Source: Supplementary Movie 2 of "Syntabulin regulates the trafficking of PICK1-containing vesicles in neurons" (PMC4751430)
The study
The authors ask how PICK1, a peripheral membrane protein that binds several synaptic receptors and is linked to vesicle traffic, is transported in cells. They test whether syntabulin, a protein already known to bind kinesin motors, has a part in this, using COS7 cells and cultured neurons.

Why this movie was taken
It is the untreated baseline of a drug experiment. COS7 cells, chosen because they are large and flat, express RFP-tagged PICK1 (red) and GFP-tagged full-length syntabulin (green). No drug is present yet; the same cells were filmed again after nocodazole, which disrupts microtubules. Live imaging on a Nikon Ti-E microscope with a 60× objective, both colours merged in a single panel, one image every 2 s for 2 min (61 frames). There is no printed clock or scale bar, and microtubules are not separately labelled.

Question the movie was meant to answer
Before any drug, where are the red and green signals, do they overlap, and does either change position over 2 min, and if so how?

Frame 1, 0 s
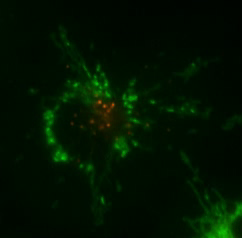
Two cargo-linked proteins are being followed in a flat COS7 cell. PICK1 is a PDZ- and BAR-domain protein that binds receptors and curved membranes; in other work its BAR domain associates with vesicles budding from the trans-Golgi network (PMC3635866). Syntabulin links the kinesin-1 heavy chain KIF5B to cargo (PMC10287671) and is known to sit on mitochondria and syntaxin-containing vesicles. Kinesin-1 generally walks toward microtubule plus ends, outward from the centrosome in a cell like this, while dynein returns cargo inward. The experiment asks whether PICK1 travels with syntabulin on these tracks, and this untreated cell sets the baseline before nocodazole removes them.

At the start, PICK1 is concentrated beside the nucleus as bright puncta in a diffuse haze, possibly around the Golgi and centrosome, with a few puncta scattered outward and over the presumed nucleus, the dark oval. No Golgi marker confirms this, and in earlier COS7 work PICK1 expressed alone was spread through the cytoplasm and gathered at the Golgi only with its partner ICA69 (PMC3635866). Syntabulin forms clumps around that oval and the PICK1 cluster, and beaded strings that radiate toward the periphery, as expected for organelles aligned on microtubules. The clumps and short rods resemble mitochondria, also without a marker. The two proteins mostly adjoin, with limited overlap where PICK1 puncta meet the syntabulin clusters. A neighbouring cell shows strong filamentous syntabulin but no evident PICK1. Movement cannot be judged from one frame.

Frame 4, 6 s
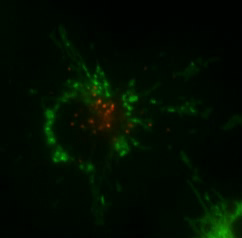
The PICK1 carriers make short, individual moves while the syntabulin-labelled organelles barely shift, so on this timescale the two proteins are not moving as one population. A PICK1 punctum beside a syntabulin strand on the side of the cluster away from the nucleus steps outward, mostly between 2 and 4 s, and ends at the strand's faint tip. The largest move belongs to a faint carrier farther out, in the space between the end of a second, thin strand and an outlying syntabulin patch: it creeps outward along that line throughout and reaches the edge of the patch by 6 s. Another punctum near the cluster shifts slightly inward by 2 s and then stays put. The outlying punctum on the far side of the nucleus also creeps, whereas those over the nucleus and most in the cluster hold their places.

Such brief, differently directed steps could be kinesin- or dynein-driven runs, but displacements this small also fit diffusion of tethered vesicles; the steady outward creep of the faint carrier is the best candidate for motor transport. By 6 s an additional PICK1 spot is distinct within the syntabulin strings above the cluster; it may have moved in or come into focus. Syntabulin's near-stillness fits large organelles, probably mitochondria, that are anchored or pausing.

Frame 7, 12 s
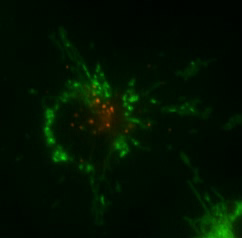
One PICK1 carrier now makes a fast inward run while the syntabulin organelles hold their places, so most of this cell's syntabulin still is not travelling with PICK1. The faint carrier that had reached the outlying syntabulin patch turns round at about 8 s and by 12 s sits at the outer tip of the thin syntabulin strand. It was seen part-way along the line at 10 s and its speed is very roughly 1 µm/s if the nucleus is a typical size, so it travelled there and did not simply come into focus. A reversal followed by a straight, fast run fits dynein taking over from kinesin on a microtubule that continues the line of the strand, and is hard to explain by tethered diffusion.

Two outlying puncta on the side of the nucleus bearing the syntabulin strings drift outward. One lies beside a long string; the other, farther out, shifts mostly after 8 s. These steps are short, so slow runs and diffusion both remain possible. A faint spot at the edge of the clump below the PICK1 cluster is no longer distinct. The perinuclear cluster only jostles, as expected if most PICK1 vesicles there are tethered. Contact with syntabulin is local, and shared movement is not yet shown.

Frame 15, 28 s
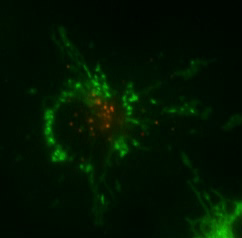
PICK1 carriers make clear directed moves in bursts separated by pauses, as motor-driven cargo would. The punctum parked at the tip of a syntabulin strand stays until about 18 s, jumps outward by 20 s, then stops. The strand stays behind, so this carrier did not take the visible syntabulin structure with it. The faint carrier at the tip of the thin strand, which had just run inward, turns back at about 14 s, passes part-way points at 16 and 18 s and is beside the outlying syntabulin patch again by 20 s, where it pauses. It has now covered the same line in both directions, so kinesin and dynein probably take turns on it along one microtubule. A third spot leaves the base of the first strand, makes its largest step between 24 and 26 s, and ends farther out.

Such jumps favour kinesin runs over tethered diffusion for these carriers, whereas the farthest punctum shifts slightly inward, then outward, which could reflect opposing motors or diffusion. Syntabulin organelles only jostle, and most clustered PICK1 stays perinuclear. Syntabulin too dim to see could still ride on the moving carriers.

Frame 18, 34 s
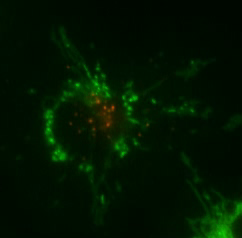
PICK1 carriers that had moved outward now return toward the cell centre, so traffic here runs both ways, probably with dynein and kinesin alternating on the same cargo. The bright punctum beyond the syntabulin strand on the side of the cluster away from the nucleus starts back between 28 and 30 s, its largest step, then slows. By 34 s it is back beside the faint outer tip of the strand, slightly inward of where it had parked before its outward jump, so the whole excursion has been undone. A dimmer neighbour also shifts slightly inward, though diffusion could explain that smaller move.

The faint carrier near the outlying syntabulin patch retreats along the line of its thin strand from about 30 s, its second inward trip on that line. By 34 s it is drawn out along the line and its streak meets the strand's visible end, which supports a shared track. The strand looks longer at that moment, but the stretched carrier could account for it. Co-transport remains unproven, because other syntabulin organelles and most clustered PICK1 only jostle, and the farthest punctum stays put.

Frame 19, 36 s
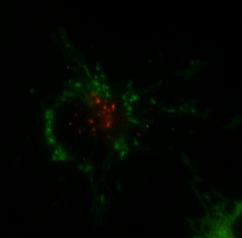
The traffic pattern is essentially unchanged over these 2 s: individual PICK1 carriers pause or make small moves while syntabulin organelles stay where they were. The returning PICK1 punctum outside the strand has stopped making inward progress, so its run was brief, as expected if the motor detached or was opposed. Its dimmer neighbour shifts slightly inward, still within the range of diffusion. The faint PICK1 spot on the thin strand lies a little farther back along it, consistent with continued inward movement on a shared track.

Syntabulin signal drops abruptly in both cells, and the background with it, while its structures keep their shapes and places and PICK1 signal hardly changes. That points to an imaging or compression change rather than protein loss or release from organelles. The clustered PICK1 puncta now show less mixed signal, so some earlier apparent overlap may have come from diffuse syntabulin background.

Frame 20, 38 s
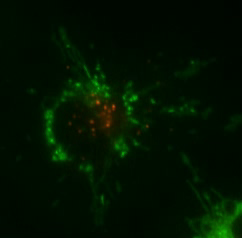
The PICK1 carriers again make only small, separate moves, as expected if each vesicle's motors switch on and off independently. The faint PICK1 spot on the thin syntabulin strand slides a little farther inward along the strand's line, extending the retreat that began at about 30 s. This step alone is no larger than the jiggling of other puncta, but repeated movement the same way along one line favours a dynein-driven run on a microtubule over diffusion. The spot remains at the strand's visible end, so the two might be moving together, but the strand is too dim there to tell.

The punctum that had returned toward the other strand stays paused, and its dimmer neighbour makes a similar small step toward that strand. Syntabulin brightens again in both cells with its structures in place, confirming that the drop at 36 s was not biological. PICK1 puncta regain mixed signal even over the nucleus, away from syntabulin organelles, so this mixing alone is poor evidence of colocalization.

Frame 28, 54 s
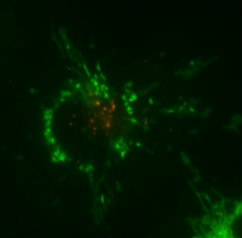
PICK1 carriers show their clearest motor-like behaviour yet: long pauses broken by quick runs, in both directions. The carrier on the thin syntabulin strand hovers near the strand's outer end until 50 s, then by 52 s lies well inward along it, drawn out along its length. That fits a dynein-driven run, with the stretch being either a tubular carrier or motion blur. The strand's outer end stays behind, so the carrier slides along the strand's path and is probably not moving with it, as I had left open at 38 s. At the nuclear margin near the lower syntabulin clumps, another punctum waits until 50 s, then jumps outward by 52 s.

The dimmer neighbour moves up to the other strand's outer punctum by about 48 to 50 s, and the two then sit side by side, without evident fusion. One punctum over the nucleus fades, perhaps out of focus.

Syntabulin organelles keep their places but change shape: the strand beside this pair shortens by about a third toward its inner end while that end brightens, as a contracting or tilting mitochondrion might. Two small bodies creep, one outward and one inward, with no clear PICK1 on them.

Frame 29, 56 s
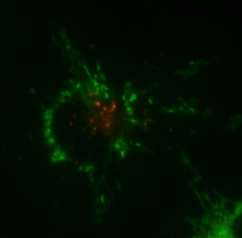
PICK1 carriers keep moving independently, and the pair outside the syntabulin strand separates, so these two vesicles had only met and not fused. One stays close to its place while its partner shifts outward and to the side within 2 s, a step that fits a short motor run or release from a tether. The carrier on the thin strand continues toward the cell centre. It is far shorter than the streak of 52 s but still slightly drawn out along its path, so the long stretch was temporary, from motion blur or a briefly extended tubule, and the continued inward progress further supports a dynein-driven run.

The outlying punctum by the long syntabulin string, which had wavered around one place until about 52 s, now shifts slightly inward, but diffusion could explain so small a step. Large syntabulin organelles and most clustered PICK1 stay put. Syntabulin signal dips in both cells again, as at 36 s, so the reduced mixed signal in PICK1 puncta does not show loss of association.

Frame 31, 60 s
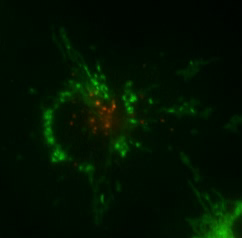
Two PICK1 carriers that had been parked together leave in opposite directions, as expected if each vesicle's own motors set its course. The partner that stepped away at 56 s makes a fast outward run by 58 s, then slows. Assuming a typical COS7 nuclear width, its speed is very roughly 1 to 2 µm/s, which is plausible for kinesin and hard to explain by tethered diffusion. Its neighbour stays near its place until 58 s, then moves back toward the syntabulin strand by 60 s, probably with dynein.

The carrier on the thin strand continues inward, but in smaller steps. The outlying punctum by the long syntabulin string also moves inward, mostly by 58 s, so the retreat noted at 56 s now looks more like a real reversal, though diffusion is not excluded. Large syntabulin organelles stay put and none visibly accompanies the outward carrier; any syntabulin on it would have to be too dim to see. Most clustered PICK1 remains perinuclear.

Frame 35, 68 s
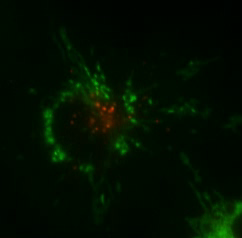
The PICK1 carrier that turned back at 60 s completes an inward run, passing beside the syntabulin strand, now a short rod, and stopping in the gap between two perinuclear syntabulin clumps. It moves steadily until about 66 s, then nearly stops. The rod stays in place, so this is probably a dynein-driven run on a microtubule alongside it. Its final contact with syntabulin is delivery to the same neighbourhood, and not evidence that the two travelled together.

The carrier that had run in along the thin strand stops just outside the upper clump, stretches at 62 to 64 s and by 66 s appears as two spots. One vesicle may have divided, or two overlapping ones may have parted. The outer of the two starts outward by 68 s.

Farther out, one PICK1 punctum moves inward by 62 to 64 s, back outward at 66 s and inward again at 68 s. That oscillation could reflect opposing motors or a vesicle jiggling on a tether. Its outer neighbour creeps inward, mostly between 62 and 66 s.

In the perinuclear cluster, two adjacent PICK1 puncta draw together by 68 s, but overlap at this resolution cannot establish fusion. Large syntabulin organelles still only jostle.

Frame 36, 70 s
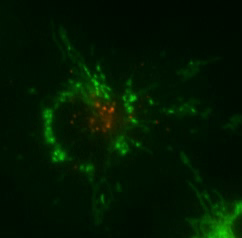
Most PICK1 carriers pause, and the few that move go in opposite directions, so outward and inward transport still operate side by side. One faint punctum just outside the perinuclear syntabulin clumps steps outward and now lies beside a small syntabulin body, which barely shifts. A short kinesin-driven run could explain this, but so could diffusion, and their closeness shows only a meeting. Farther toward the periphery, another faint PICK1 spot shifts slightly inward, also too small a step to assign to a motor.

The carrier that ran inward along the strand stays between the two syntabulin clumps with only a slight outward nudge, so it has probably detached from its track or been tethered there. The two clustered PICK1 puncta still touch, leaving fusion unresolved. Syntabulin organelles hold their places. The syntabulin channel brightens across both cells and the background, so the stronger mixed signal in PICK1 puncta, even over the nucleus, does not mean syntabulin was recruited.

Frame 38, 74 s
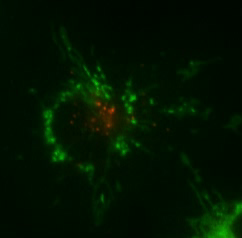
PICK1 carriers meet syntabulin organelles and leave them again, so their contacts look transient here. The faint punctum that reached the small syntabulin body by 70 s has left it by 72 s, apparently stepping back toward the cell centre, and the body stays behind. That quick reversal fits a switch to dynein or recoil on a tether, and it weakens any case that the two were bound together as cargo.

By the lower nuclear margin, another PICK1 punctum creeps toward a syntabulin clump, mostly after 72 s, and touches its edge by 74 s. The clump does not move to meet it, so the contact could be a track crossing, tethering or chance. Outside the strand, the oscillating punctum drifts inward and sideways in small steps that diffusion could also produce, while its outer neighbour pauses.

The carrier lodged between the perinuclear clumps shifts slightly outward by 72 s, then holds against the syntabulin. Most clustered PICK1 and the large syntabulin organelles only jostle.

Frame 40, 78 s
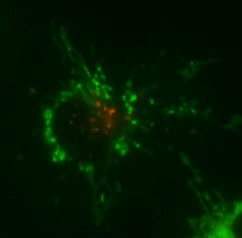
PICK1 carriers again run both ways at once while the syntabulin organelles stay put. A faint PICK1 signal just outside the perinuclear clumps stretches at 76 s into a streak aimed at the small syntabulin body left behind at 72 s. By 78 s the streak is gone and two spots remain, a fainter one at that body's edge and a brighter one back toward the clump. A drawn-out tubule that broke, or two carriers parting, would leave this pattern; a single fast outward run would not explain the spot that stayed. Whether the spot at the body is the same carrier returning is unclear, but the body has not moved, so repeated visits may mean it lies beside a well-used track.

The carrier lodged between the perinuclear clumps pulls away from the syntabulin it was touching, moving inward mostly after 76 s, and ends beside a fainter PICK1 spot. Its stop there was therefore reversible. The two puncta farther out also edge inward, within the range of diffusion. The punctum at the lower nuclear margin shifts along the clump's edge without taking the clump with it. Most clustered PICK1 stays perinuclear.

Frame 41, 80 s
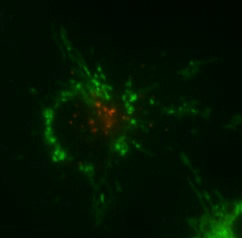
The carrier that had been lodged between the perinuclear syntabulin clumps continues toward the PICK1 cluster, so its departure at 78 s was the start of an inward move. Its fainter companion shifts the same way but less, widening the gap between them, so the two are probably separate vesicles moving independently. The flanking syntabulin stays put. A slow dynein-driven run fits, although the step is short.

On the nuclear side of the cluster, two PICK1 puncta shift slightly while those over the nucleus hold, so these vesicles probably moved locally rather than with the whole cell. Jostling on tethers could explain this. The two outer puncta barely creep inward, and the spot at the small syntabulin body's edge fades, having left or gone out of focus.

Syntabulin dims throughout the field, an imaging dip, so the purer PICK1 signal does not mean dissociation.

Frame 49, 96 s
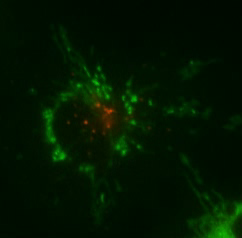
PICK1 carriers keep starting and stopping separately, and two now move over the presumed nuclear area in different directions, each covering only part of it. The punctum at the lower nuclear margin leaves the syntabulin clump it had touched, moves mostly between 82 and 90 s toward the PICK1 cluster, then slows. The clump stays behind, so that contact was also reversible; the inward path fits a dynein-driven run above or below the nucleus. The bright punctum on the cluster's nuclear side instead shifts a shorter distance away from it, mostly between 88 and 94 s, by kinesin-driven transport, release from a tether or diffusion.

The carrier that had left the gap between the perinuclear clumps turns back outward after 90 s, so its approach to the cluster was not a committed delivery. Farther out, one punctum steps outward while its neighbour drifts inward and sideways. A faint spot appearing below the nuclear-side puncta by 94 s may have separated from them or come into focus. Large syntabulin organelles still hold their places.

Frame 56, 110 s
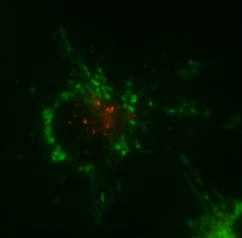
PICK1 traffic still runs both ways around largely stationary syntabulin organelles. One outer punctum leaves its place early and, if tracking holds, moves inward by 100 s and joins PICK1 signal in the gap between the perinuclear syntabulin clumps by 104 s. That fits a dynein-driven run, and two carriers using this gap suggest a shared track. Its outer neighbour stays nearly still. A second inward traveller is dimmer: a spot at the outer edge of the upper clump at 98 s probably passes over or through the clump and is on its inner side by about 104 to 106 s, leaving the syntabulin where it was. A faint PICK1 spot beside the upper clump goes the other way, reaching the small syntabulin body visited earlier by 108 s and edging back by 110 s.

In the cluster, PICK1 signal that looked like one bar at 96 s resolves into two puncta by 104 s, so these vesicles were touching and had not fused. Another spot separates toward the clumps by about 100 s, then hovers. The nuclear-area puncta barely move.

The upper syntabulin clump keeps its ring-like outline around a dark centre, as it has since early in the recording; only its lower beads shift slightly.

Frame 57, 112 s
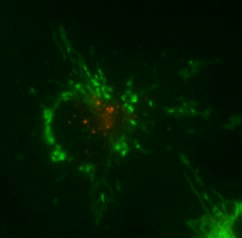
PICK1 traffic is mostly paused over these 2 s, with only short individual moves, as expected from carriers that spend much of their time tethered or detached from motors. In the gap between the perinuclear syntabulin clumps, the PICK1 signal that had joined by 104 s dims and separates slightly into two spots. It therefore probably comes from neighbouring vesicles, although a small focus change could also reveal this. The faint spot beside the small syntabulin body and the outer punctum both edge inward, too little to distinguish dynein from diffusion.

The two clustered puncta, and those over the nucleus, hold their places. The syntabulin organelles, including the ring-shaped upper clump, stay still. Syntabulin brightens in both cells and the background, recovering from a one-image dip at 110 s, so the more mixed signal in PICK1 puncta does not show recruitment.

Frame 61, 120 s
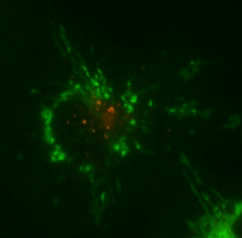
PICK1 carriers finish the recording mostly paused or making small, separate moves, while syntabulin organelles only bend or jostle in place. Between the PICK1 cluster and the upper perinuclear clump, one PICK1 spot hovers and is brighter by 118 to 120 s, although a focus change could explain the brightening. The spot beside the small syntabulin body is there until 116 s; at 118 s a faint spot lies at the clump's outer edge instead, and by 120 s neither is distinct. The carrier may have run inward or defocused, and the body remains. In the gap, PICK1 signal touches the short syntabulin rod at 118 s and by 120 s lies farther inward, without the rod.

The clustered pair crowds together by 116 s and changes its arrangement by 120 s, fitting tethered neighbours more than stable fusion. Below it, a punctum brightens and shifts outward after 118 s, too little to assign to kinesin.

Across this baseline, PICK1 shows bidirectional, probably microtubule-based runs, with brief syntabulin contacts but no convincing joint transport. Undetectably dim syntabulin could still ride on carriers, and dependence on microtubules awaits nocodazole.

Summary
PICK1 behaves here as vesicle cargo: most stays in a perinuclear cluster, possibly around the Golgi and centrosome, while a few carriers pause, run and reverse independently. Syntabulin marks larger clumps and radial strings that resemble mitochondria on microtubules. These mostly jostle in place, although one strand shortens to about half its length between roughly 24 and 60 s.

Most early PICK1 steps were small enough for tethered diffusion, but one faint carrier shuttled along the line between a thin strand and an outlying syntabulin patch: outward by 6 s, inward at 8–12 s, outward at 14–20 s and inward again from 30 s, ending with a long inward run at 50–52 s. By 18–20 s another carrier jumped outward past a strand's tip, and at 28–34 s it returned to where it had started. Two parked carriers separated from 56 s, one running outward by 58 s at perhaps 1–2 µm/s and the other inward until about 66 s. Between 82 and 94 s two puncta moved over part of the presumed nuclear area in different directions. By 120 s most carriers were paused. This fits kinesin and dynein acting intermittently on each vesicle, while tethering holds the rest near the nucleus. No motor or microtubule was labelled.

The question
The movie answers this partly. Location is clear: PICK1 clusters beside the nucleus with scattered puncta, and syntabulin surrounds the cluster and extends outward (0 s, 120 s). Overlap is limited, mostly contact where the two adjoin. Mixed signal is unreliable as evidence of colocalization: puncta over the nucleus and running carriers hold a similar small share of syntabulin-channel signal, at least part of it from colour compression, and the syntabulin channel dips as a whole at 6, 36, 56, 68 and 110 s. Position changes are clear for PICK1, with outward and inward runs (8–20, 28–34, 50–68, 82–94 s), whereas syntabulin organelles bend, shorten or creep slightly. Carriers leave syntabulin behind (18–20, 72, 82–90 s), so joint transport is not shown. Dim syntabulin on moving carriers cannot be excluded. In the companion recording after nocodazole, PICK1 puncta move about a third as far in 10 s, which supports microtubule dependence, although that recording is of one field without a vehicle control.

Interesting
First, PICK1 carriers repeatedly reach one small syntabulin body (70, 78, 108 s) and use one gap between clumps. These could be pause sites or busy microtubule crossings. Confidence is moderate for the visits and low for the cause. Labelled tubulin and mitochondria, with contact times compared against randomized positions, would test this.

Second, inward runs are as evident as outward ones, and one carrier covers the same line several times in both directions, suggesting dynein shares this cargo with kinesin. Confidence is moderate. Inhibiting dynein and depleting syntabulin separately should show whether inward or outward runs are lost; tracking many carriers would give run lengths and speeds.

Third, the neighbour without evident PICK1 has dense, filamentous syntabulin, whereas the PICK1-expressing cell has clumps and separate strings. PICK1 might alter organelle arrangement, but syntabulin expression level, cell shape or health could equally explain it. Confidence is low, with one cell of each kind. Many cells matched for syntabulin level, with and without PICK1, and a mitochondrial marker would test it.

